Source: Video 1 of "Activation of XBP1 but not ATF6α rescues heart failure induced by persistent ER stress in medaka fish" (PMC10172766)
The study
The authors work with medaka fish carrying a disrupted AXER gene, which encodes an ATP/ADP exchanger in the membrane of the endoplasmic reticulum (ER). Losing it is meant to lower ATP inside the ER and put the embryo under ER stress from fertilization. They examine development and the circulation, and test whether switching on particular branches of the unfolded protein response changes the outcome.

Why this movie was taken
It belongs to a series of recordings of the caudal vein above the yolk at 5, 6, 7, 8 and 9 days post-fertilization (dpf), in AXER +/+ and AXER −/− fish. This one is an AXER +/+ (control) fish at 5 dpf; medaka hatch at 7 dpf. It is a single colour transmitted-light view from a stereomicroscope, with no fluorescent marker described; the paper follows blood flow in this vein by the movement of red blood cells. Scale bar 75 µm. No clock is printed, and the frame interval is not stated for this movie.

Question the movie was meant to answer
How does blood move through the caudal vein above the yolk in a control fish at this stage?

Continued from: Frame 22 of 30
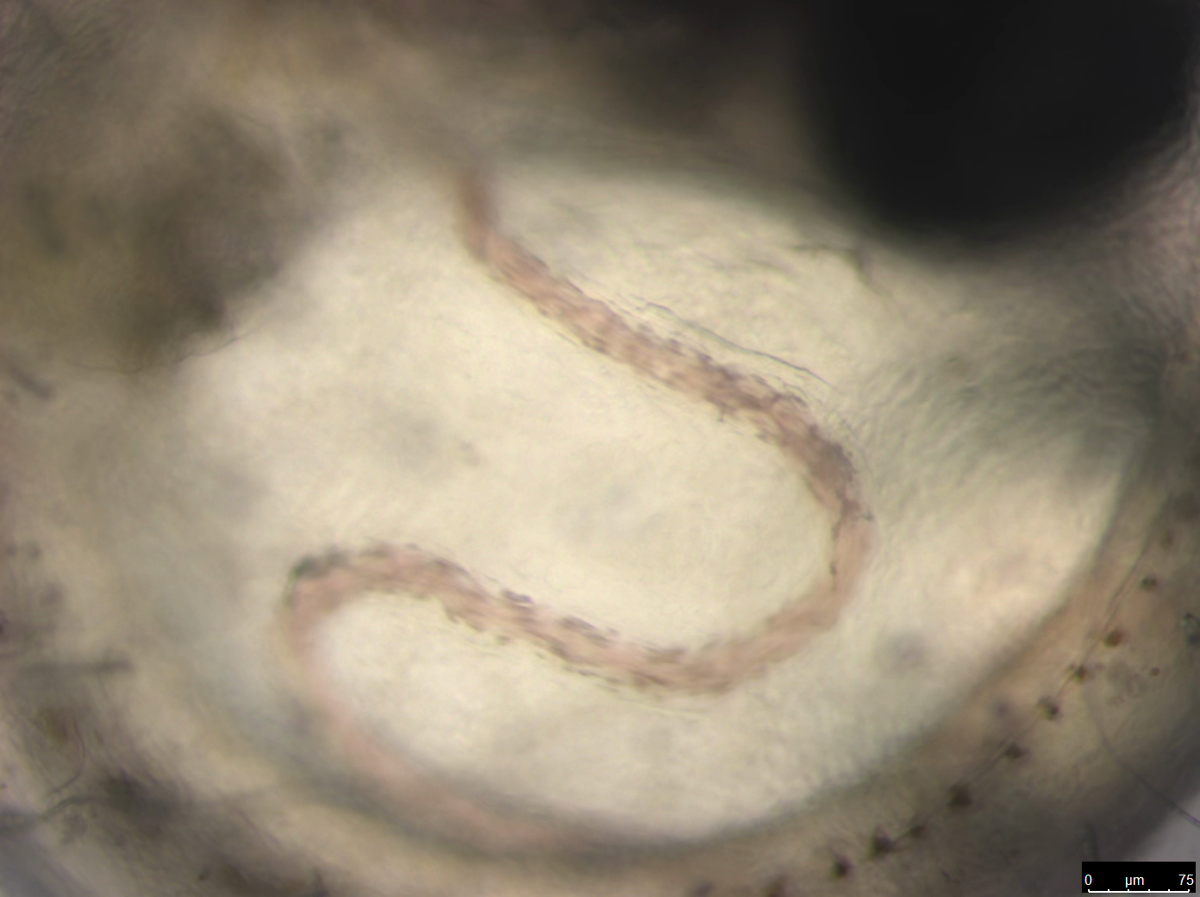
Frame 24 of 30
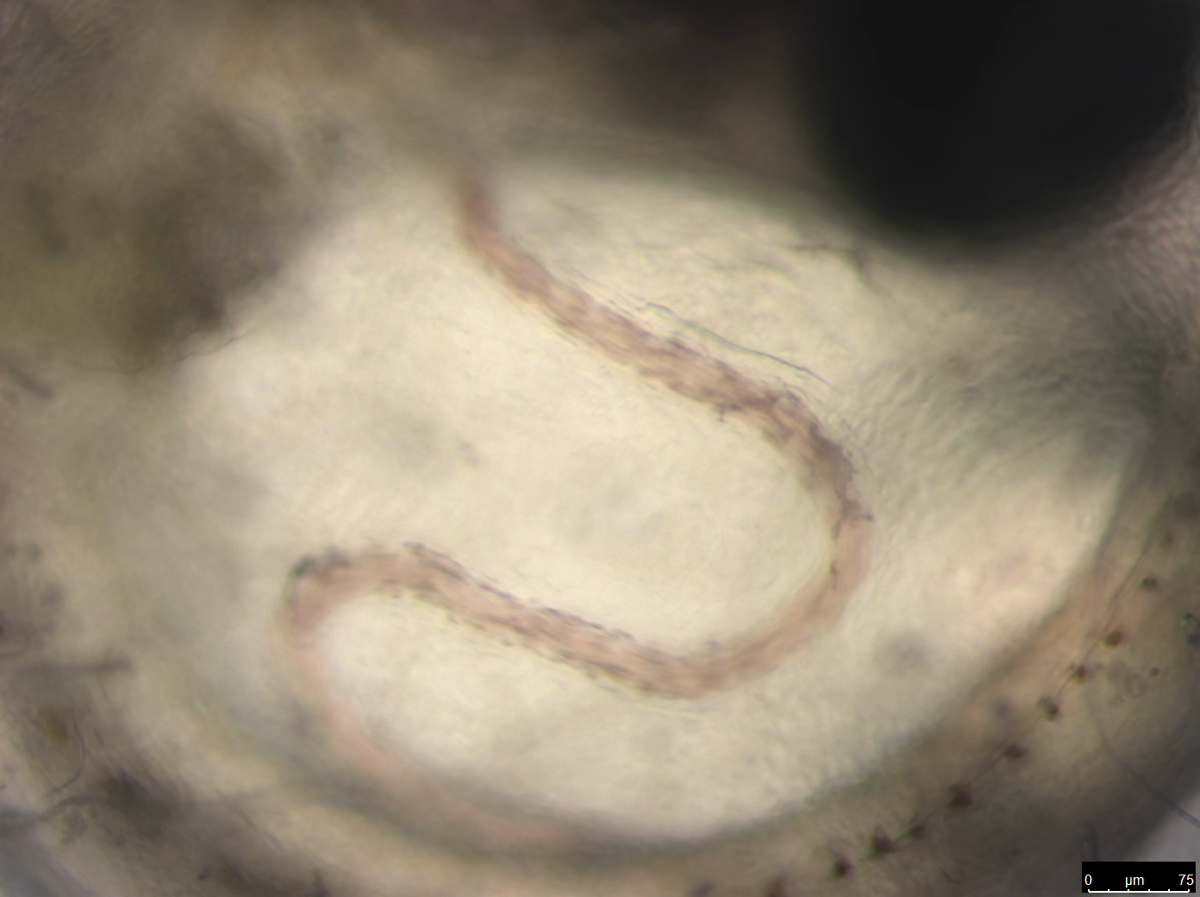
The red cells slowed to about 54 µm per frame in the core up to frame 23 and have now sped up, to about 63 µm. Short, distinct erythrocytes still show across both limbs at frame 23. Now they blend into long streaks through the upper limb and much of the lower limb's core, and the marks along the lower limb's inner edge are drawn out too. The layer beside the endothelium has also quickened, from about 30 to about 35 µm, as one pressure change acting on the whole stream would produce. The timing keeps to the four-frame rhythm, so the heartbeat remains the likeliest source.

The small groups of cells seen on that inner edge at frame 22 have not persisted as a fixed clump, which supports cells in transit rather than adhesion. Next to the still-sharp wall spur, a dark patch stays in place, probably pigment. The vein remains full and equally wide.

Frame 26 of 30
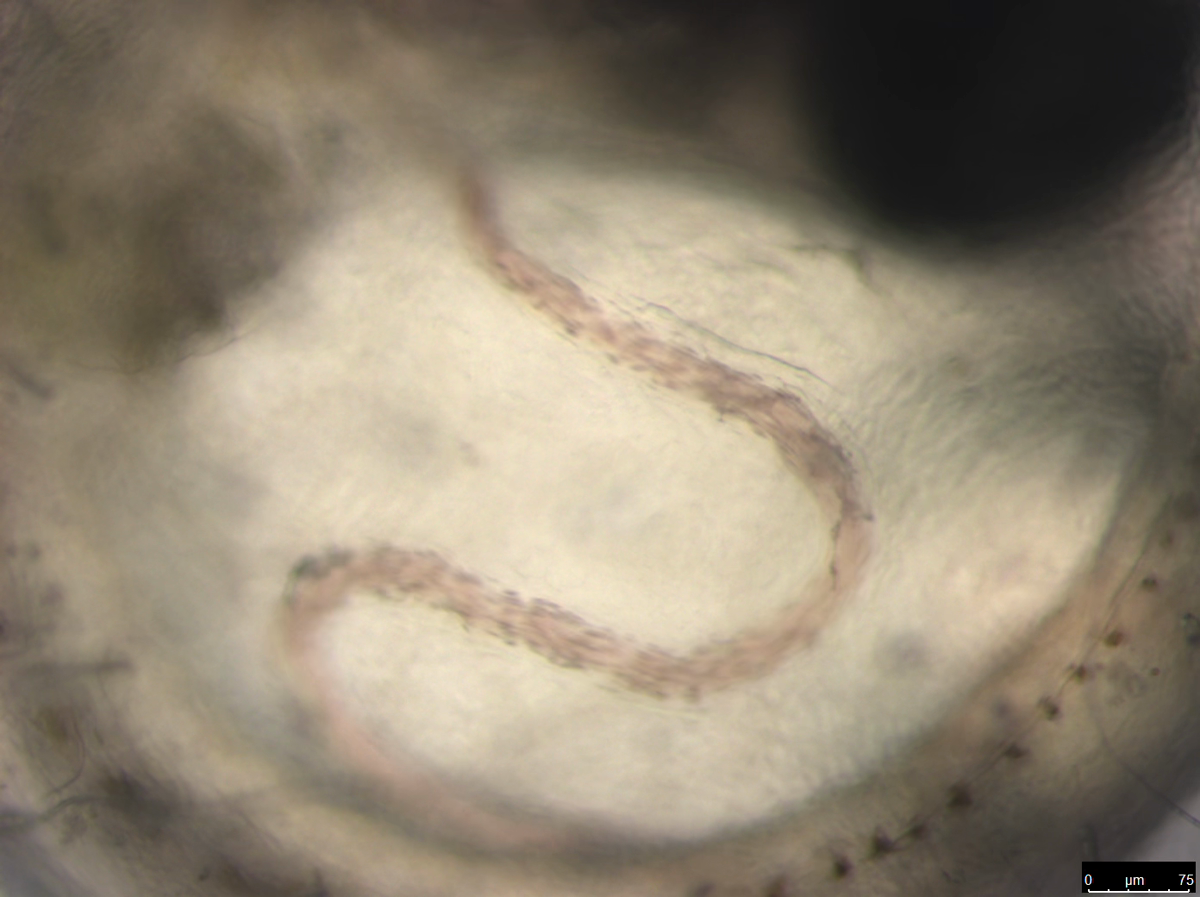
The red cells surged in both limbs up to frame 25, with the core covering about 74 µm, and have now slowed to about 64 µm. Long streaks still run through the upper limb at frame 25. Now short, separate erythrocytes show across much of its width and through the lower limb, even in the core, as in earlier easings of this heartbeat-like rhythm. The wall spur stays fixed.

At frame 25 the lower limb also carries an uneven stretch, where a pale, slanting gap partly separates the packed cells and a small group juts from the outer edge. One frame later cells fill that stretch again. It was probably a brief plasma-rich space between groups of cells being carried toward the far bend, rather than a constriction or an adherent clump, though image capture during fast flow could exaggerate it. The column therefore varies locally in packing, but the vessel stays open, with no visible stall.

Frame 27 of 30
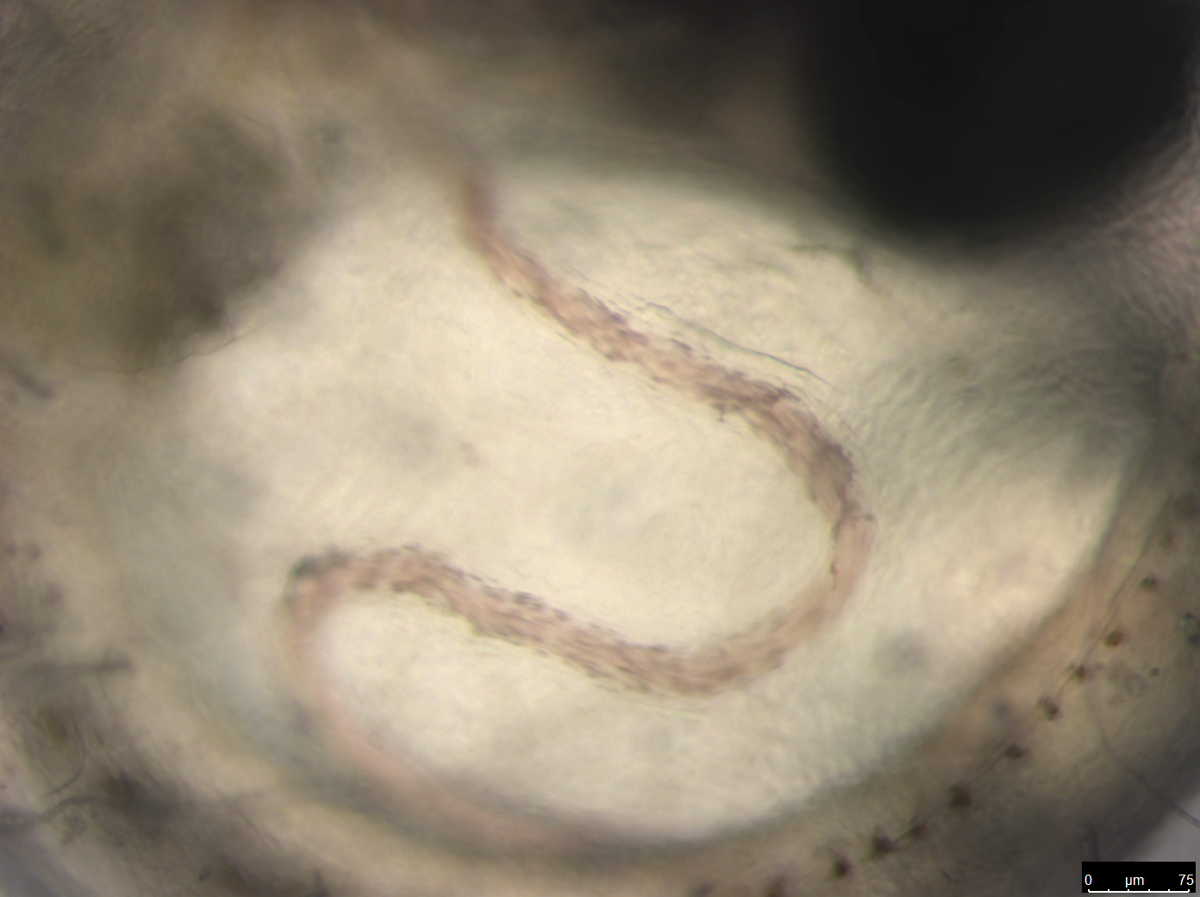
The red cells have passed through another slow interval, the core covering only about 52 µm, and the centre of the stream may just be starting to pick up. In the lower limb, erythrocytes that were separately visible across the core now blend into a smooth band with lengthwise streaks. Along its inner edge, short, distinct cells remain, in a new arrangement and with pale gaps between them and the core. Cells at the edges of this limb moved about 29 µm, little more than half as far as the core, which fits drag at the endothelium and a plasma-rich layer there, although cell overlap could smooth the core.

The upper limb's core also smooths a little, but separate cells and dense patches persist, mainly along its outer edge. Its cells were as slow as those in the lower limb, so the difference in look is probably one of packing or focus. The minimum falls about four frames after the last, as the heartbeat rhythm predicts. The wall spur stays fixed and sharp, and the vein remains full and equally wide, with no visible stall.

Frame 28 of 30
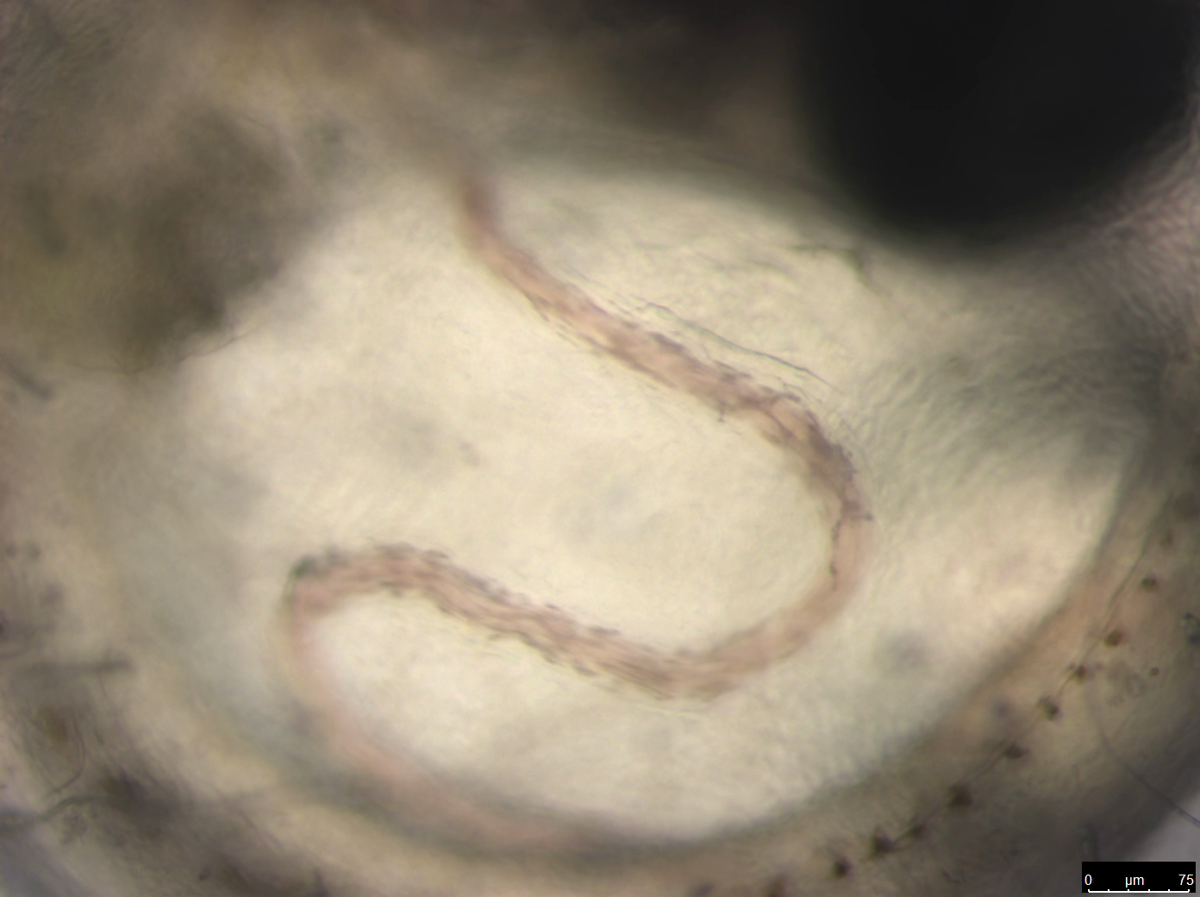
The red cells have sped up through the whole stream, with the core covering about 64 µm after about 52 µm in the interval before. Erythrocytes in the upper limb, which showed as separate cells and dense patches one frame ago, have merged into a smooth band with lengthwise streaks. The lower limb's core stays smooth, and the marks along its edges are longer and softer; cells there advanced by about 34 µm after about 29 µm, so the layer beside the endothelium has quickened too. Both limbs agree, and this rise comes about four frames after the last, so it suits a heartbeat-modulated stream.

Just past the still-sharp wall spur, the fixed pale area outlined by dark lines stands out at the upper bend, as it did at frame 16. It probably shows more clearly because the cells behind it blur, and pigment-cell processes over the vessel would explain it. The vein remains full and equally wide.

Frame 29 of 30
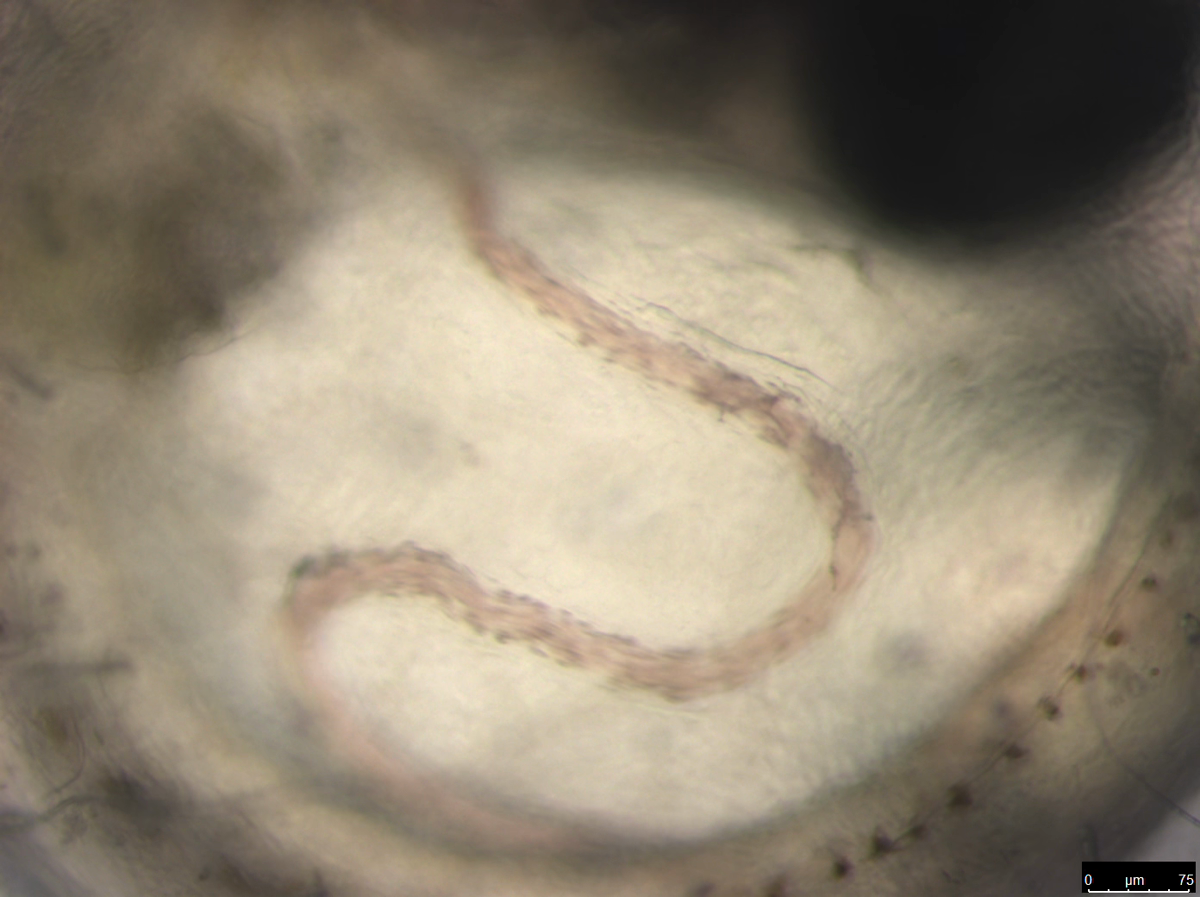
The red cells surged through this interval, with the core covering about 71 µm and cells beside the wall about 41 to 50 µm, and speed has probably begun to ease by its end. Erythrocytes that blended into a smooth band in the upper limb now show as many short, separate marks. Along both edges of the lower limb, long soft streaks give way to compact, crisp cells. That limb's core keeps some lengthwise streaking, so any easing is partial. The surge reaches both limbs together, and again about four frames after the last, as a heartbeat would drive it. Cell packing could add to the change in texture.

Just past the fixed wall spur, dense cells now cover part of the pale, outlined area, but its outline keeps its place, as a fixed feature over or beside the vessel should. The marginal cells are again replaced and the vein stays full and equally wide, so flow continues without a visible stall.

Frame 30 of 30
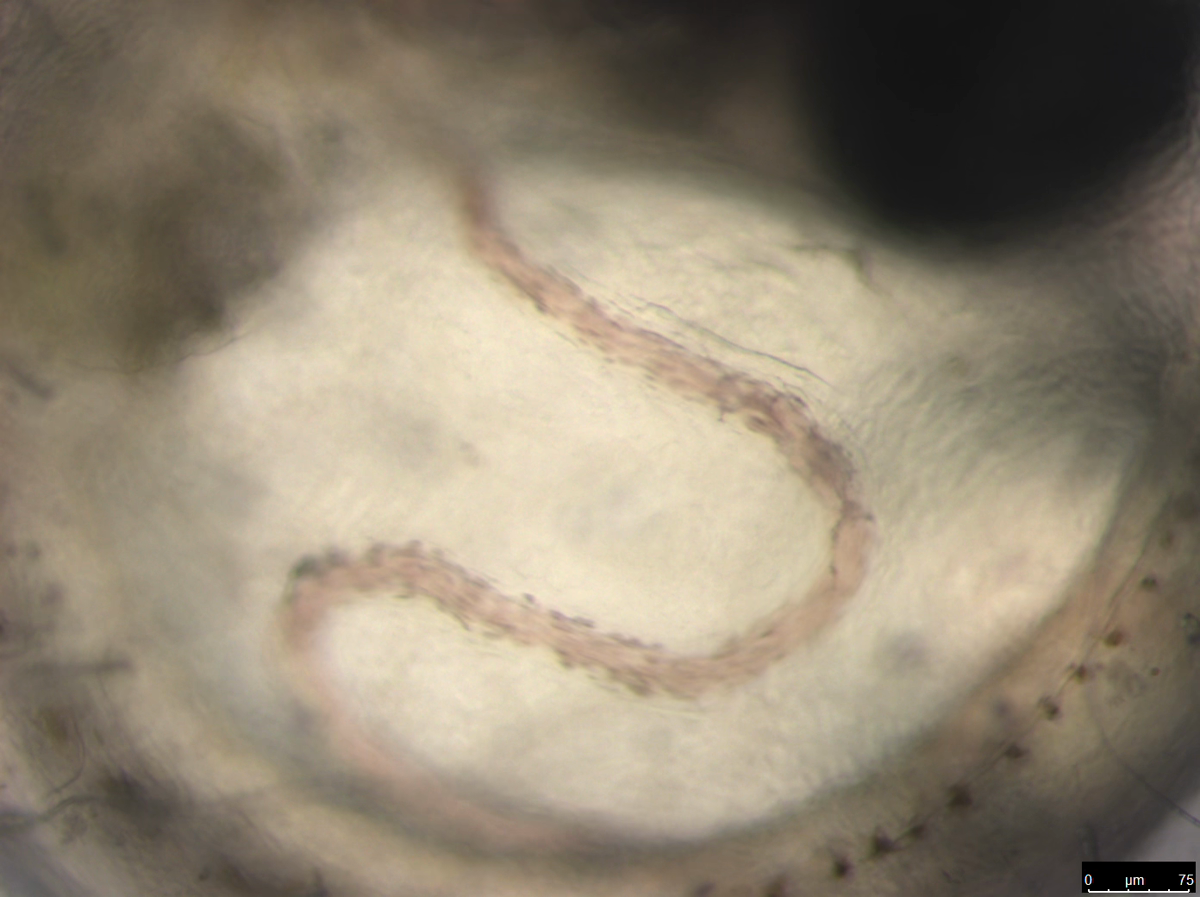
The red cells have eased in both limbs, with the core covering about 60 µm after about 71 µm in the interval before, while those beside the wall advance by about 35 µm and can be seen singly. Lengthwise streaks still mark the upper limb and parts of the lower core, but cells that are still streaming would show these too. Along the lower limb's inner edge, distinct cells sit in new small groups with pale gaps around them, as expected of a slower, plasma-rich layer beside the endothelium.

Just past the fixed wall spur, the outlined pale area is largely hidden by dense cells, though part of it still shows.

Over the whole movie, this control vein stays open, filled and equally wide. Its red cells stream one way, along the upper limb to the bend nearest the eye and then along the lower limb toward the far bend, faster in the core than at the wall. Speed rises and falls about every 3.8 frames without stopping or reversing, in step with tissue beside the eye, so the heartbeat very probably drives it. Without the frame interval, velocity and beat rate cannot be given in real time.

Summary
The vein carries blood out of the tissue bordering the yolk, along the upper limb to the bend nearest the eye, and along the lower limb toward the far bend. That it ends at the heart is known from medaka anatomy, where yolk veins join the embryonic veins to the heart (PMC6603046); the junction is not in view. The endothelium encloses a column of haemoglobin-rich erythrocytes about 35–40 µm wide. From frame 1 to frame 30 this column stays continuous and equally wide while its cells move on, so the vein remains open and perfused.

The core of the stream moves about 50 to 80 µm between frames, and cells beside the wall about 30 to 50 µm, as drag at the endothelium would produce. Speed rises and falls about every 3.8 frames in both limbs together. It is fastest around frames 1–2, 5–6, 9–10, 13, 17, 20–21, 24–25 and 28–29, and slowest around frames 3–4, 7–8, 11–12, 15–16, 19, 22–23 and 26–27. Tissue beside the eye jerks with the same period, so the heartbeat is very probably the driver. The smoother or grainier look of the cells follows speed only loosely, because packing and focus also affect it. A spur and branched dark material at the bends stay fixed, probably pigment or wall. Times are frame numbers only, because the interval is unknown.

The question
The movie largely answers the question. In this one control fish at 5 dpf, blood moves as a full, unbroken, one-way stream through an open vein, pulsing but never stopping or reversing from one frame to the next, with no lasting clump or narrowing. The shared shift of the cells in both limbs shows the direction; the repeated change in that shift, for example about 52 µm before frame 4 and about 71 µm before frame 6, shows the pulse. What remains open is real time. If this heart beat at about 163 beats per minute, the average reported for medaka embryos at 28 °C (PMC7005164), and each cycle seen here were one beat, a frame would last about 0.1 s and the core would move at roughly 0.6 mm per second. That is an estimate, not a measurement. The movie says nothing by itself about AXER loss.

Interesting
First, flow in a vein this far from the arteries still pulses, yet the slowest core speed is about two thirds of the fastest. The filling heart may draw blood in with each beat, or the arterial pulse may pass through. I am confident of the pulse and fairly sure of its link to the heart, but not of the mechanism. High-speed imaging of the heart chambers and vein together would show which phase of the beat matches the surge.

Second, erythrocytes beside the wall often sit apart from the packed core, with pale gaps between (frames 8, 15, 22, 30). This could be a plasma-rich layer that lowers drag and lets cells slide past the endothelium. I am moderately sure, since focal depth could mimic it. An endothelial reporter with a plasma dye, imaged confocally at high speed, would test it.

Third, marginal cells appear in small groups that are soon replaced (frames 22–24, 30), and a slanting gap crosses the lower limb at frame 25. Erythrocytes may travel in loose clusters, perhaps through weak aggregation or merging streams. I have low confidence, as chance packing or image capture could explain both, and single groups could not be matched reliably between frames. Tracking labelled erythrocytes would help.

Fourth, dark material, a spur and a pale outlined area at the upper bend persist throughout the movie. Pigment cells may settle along the vessel there. I am sure these are fixed, but unsure what they are; pigment-cell and endothelial reporters would identify them.

